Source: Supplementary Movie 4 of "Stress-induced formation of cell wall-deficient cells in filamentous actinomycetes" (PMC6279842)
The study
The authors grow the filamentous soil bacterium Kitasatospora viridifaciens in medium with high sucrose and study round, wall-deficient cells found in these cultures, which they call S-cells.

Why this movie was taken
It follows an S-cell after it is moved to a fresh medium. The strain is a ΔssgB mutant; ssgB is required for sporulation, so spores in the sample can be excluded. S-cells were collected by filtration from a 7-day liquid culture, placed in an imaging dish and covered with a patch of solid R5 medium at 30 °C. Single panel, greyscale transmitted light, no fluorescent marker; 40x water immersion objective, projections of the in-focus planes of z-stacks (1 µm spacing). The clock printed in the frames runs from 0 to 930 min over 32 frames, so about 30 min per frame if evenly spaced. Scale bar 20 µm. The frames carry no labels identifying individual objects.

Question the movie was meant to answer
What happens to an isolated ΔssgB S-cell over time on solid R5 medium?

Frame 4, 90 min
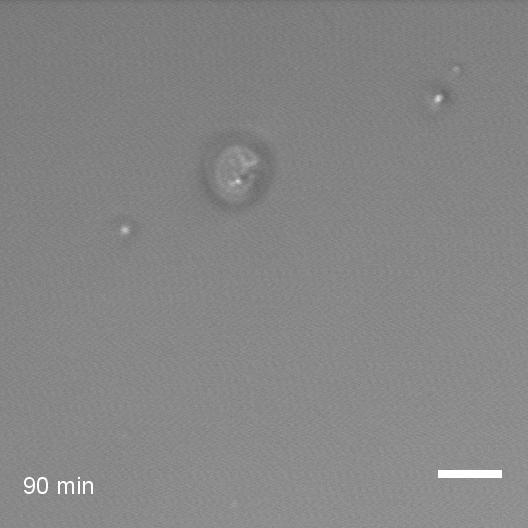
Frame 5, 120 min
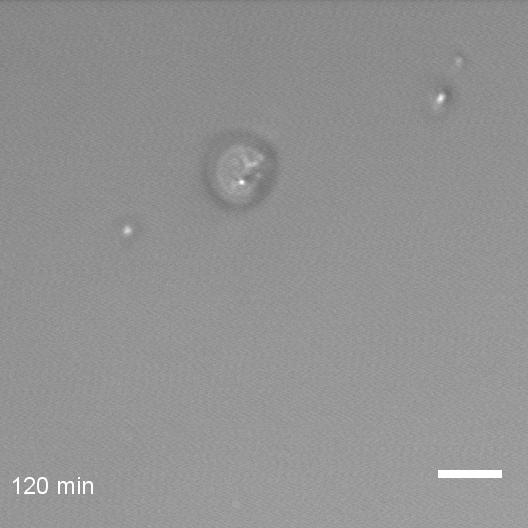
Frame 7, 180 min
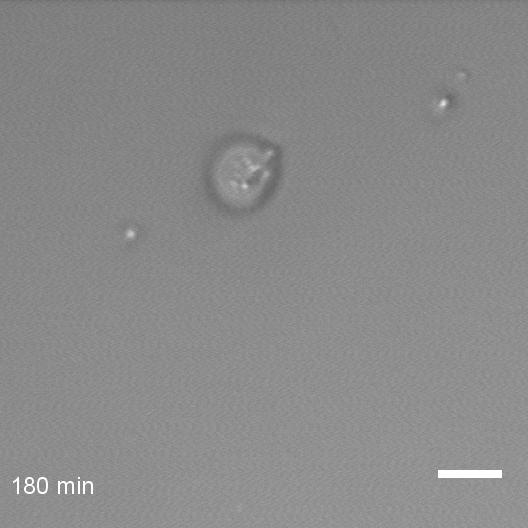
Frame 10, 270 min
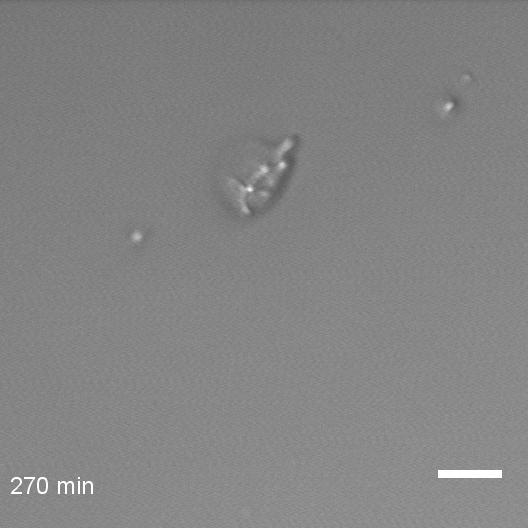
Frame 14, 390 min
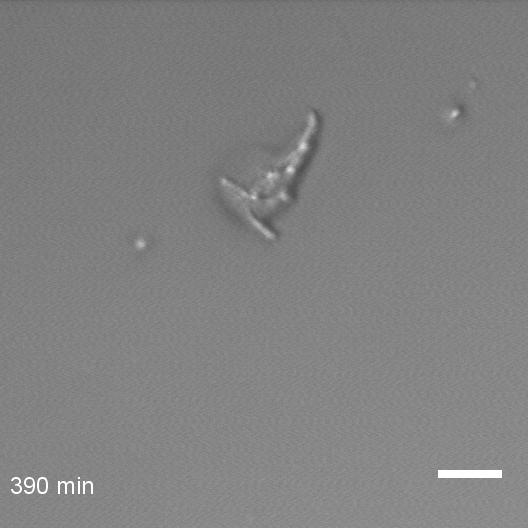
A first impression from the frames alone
The main body pales within one frame interval, yet the growing tip does not pause. Seen: the body enlarges for three hours, then loses most of its bright contrast and its surrounding dark halo between 180 and 210 min. A faint outline of similar extent remains. The network stays refractile, and the process keeps advancing across that interval by roughly 3 µm (drift-corrected, approximate). Neighbouring bodies keep their contrast. Established: tip growth needs turgor and precursors. Inference: the growing structure may already have been sealed off from the rest of the cell, so that swelling ended in leakage of a wall-less compartment while an inner walled compartment survived. Regrowth would then be partial rescue, not conversion of the whole cell. Flattening, or rapid transfer of cytoplasm into the network, are alternatives.

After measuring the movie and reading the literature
Wall-less cell collapses while its filament keeps growing
In the one regrowing cell filmed, much of a swollen wall-less bacterial cell loses its optical contrast within half an hour and leaves a faint ghost, while the filament already growing from it carries on; the paper's figure legend already names the collapse.

S-cells are large round cells without a proper wall that bud from Kitasatospora hyphae in high sucrose. The movie follows one such cell returning to filamentous growth. Whether its body leaked, and whether its filament was sealed off first, cannot be tested here: there is no cytoplasm, membrane or DNA marker, no height, and one frame per 30 min.

The observation itself is real, in 1 of 1 cell. A filament-free part of the body drops from +7.9 to -1.2 grey levels between 180 and 210 min; no earlier frame pair changed by more than 1.9, and background varies by about 0.6. The halo weakens by half on the left and keeps nearly the same radius; upper-left it can be followed to at least 450 min. Debris contrast and background are steady, so focus and scaling are poor explanations. The filament tip advances 2.7 µm across the interval, against 1.9 before and 1.5-3.3 after. A pause of several minutes would be invisible.

Some measurements limit this. The lower part of the body, overlapped by filaments, hardly pales. The remaining left halo is close to its strength in the first frame, and the zero-crossing radius falls although the halo radius holds.

The best explanation is that the upper and left wall-deficient part lost its contents and left a ghost while a pre-existing filament system survived. Transfer into filaments is unlikely: a 7.5 µm sphere holds about 1,770 µm3, and the visible filaments gained at most tens of µm3. Flattening should widen the outline, which did not happen, but is not excluded. Prior sealing is plausible and untested; rapid resealing, or a hyphal fragment attached from the start, would look the same. A reviewer raised spore-like sources and fragments, and the mutant excludes only spores.

The core event is in print. The Fig. 4j legend says mycelial outgrowth leads to collapse of the S-cell at 210 min. That cause is also not established by this cell, since swelling and outgrowth both precede collapse. What is left is the measured ghost, the tip's uninterrupted advance and the sealing idea. Contained lysis with a surviving neighbour is known in walled Streptomyces, and viable vesicles are freed from bursting Listeria L-forms.

None of five other movies shows regrowth. The Methods state stacks every 5 min, so the authors may hold frames that could time the collapse against the tip. The finding is sound but mostly already printed.

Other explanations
1. Transfer of cytoplasm into the network (about 5%). Against: a sphere of 7.5 µm radius holds about 1,770 µm3; visible skeleton is 24 µm before and after and 29 µm one frame later, width about 2.0 µm, so the gain is at most tens of µm3. Caveats: sphere assumed; skeleton partly hidden before paling; the mask area rises from 36 to 46 µm2.
2. Flattening or partial water loss without rupture (about 20%). For: one projected view, no height; halo only halved; lower part unchanged. Against: a constant-volume flattening should widen the outline, which is unchanged or 0.3-0.4 µm smaller.
3. Focus or a changed set of averaged planes (about 5%). For: Methods average chosen in-focus planes; network looks sharper; cells in Movie 5 pale reversibly. Against: debris contrast and background steady; paling lasts.
4. The filament came from an attached hyphal fragment, and the S-cell lysed beside it (about 15%; overlaps with lysis). For: bright spots and a notch on one rim in frame 1; a reviewer raised spore-like sources and hyphal fragments. ΔssgB excludes spores, not fragments. Against: S-cells carry internal membrane bodies that could be the same spots; the sample was filtered.

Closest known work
PMC6279842 (opened): the source and nearest. Same: collapse at 210 min, attributed to outgrowth. Left over: the numbers, the ghost, the uninterrupted tip at 30 min resolution, and the untested sealing idea.
PMC5680176 (opened): nearest for mechanism. Streptomyces venezuelae; lysis confined by cross-walls while the neighbouring compartment grows on; whole-colony dark-to-pale lysis within one 5 min interval in an ftsZ mutant. Differs: walled mycelium.
PMC5123018 (opened): Listeria L-forms; viable internal vesicles released when the mother bursts. Differs: survivors are wall-less.
PMC8092295 (opened): K. viridifaciens L-form mother lyses after making progeny; switches to mycelium on MYM; no collapse during regrowth in passages read.
PMC12585849 (opened): reversion needs DivIVA; no such event in passages read.
PMC6463199 (opened): giant E. coli protoplast regeneration; not described in passages read.
PMC3368840 (abstract only): intracellular vesicles as reproductive elements in Listeria L-forms.

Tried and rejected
Debris tracking failed from frame 27, so analysis stops at frame 26. The lower process could not be timed as starting before or after paling: readings before frame 12 depend on threshold. Skeleton length before frame 8 is partly hidden by the bright body. Summed contrast over the region was uninformative because the growing network dominates. Whole-body paling was dropped as a claim because the lower sector does not show it. Nine searches found no paper on S-cell collapse during regrowth; early Streptomyces protoplast work is mostly outside the open collection, so absence is weak evidence.

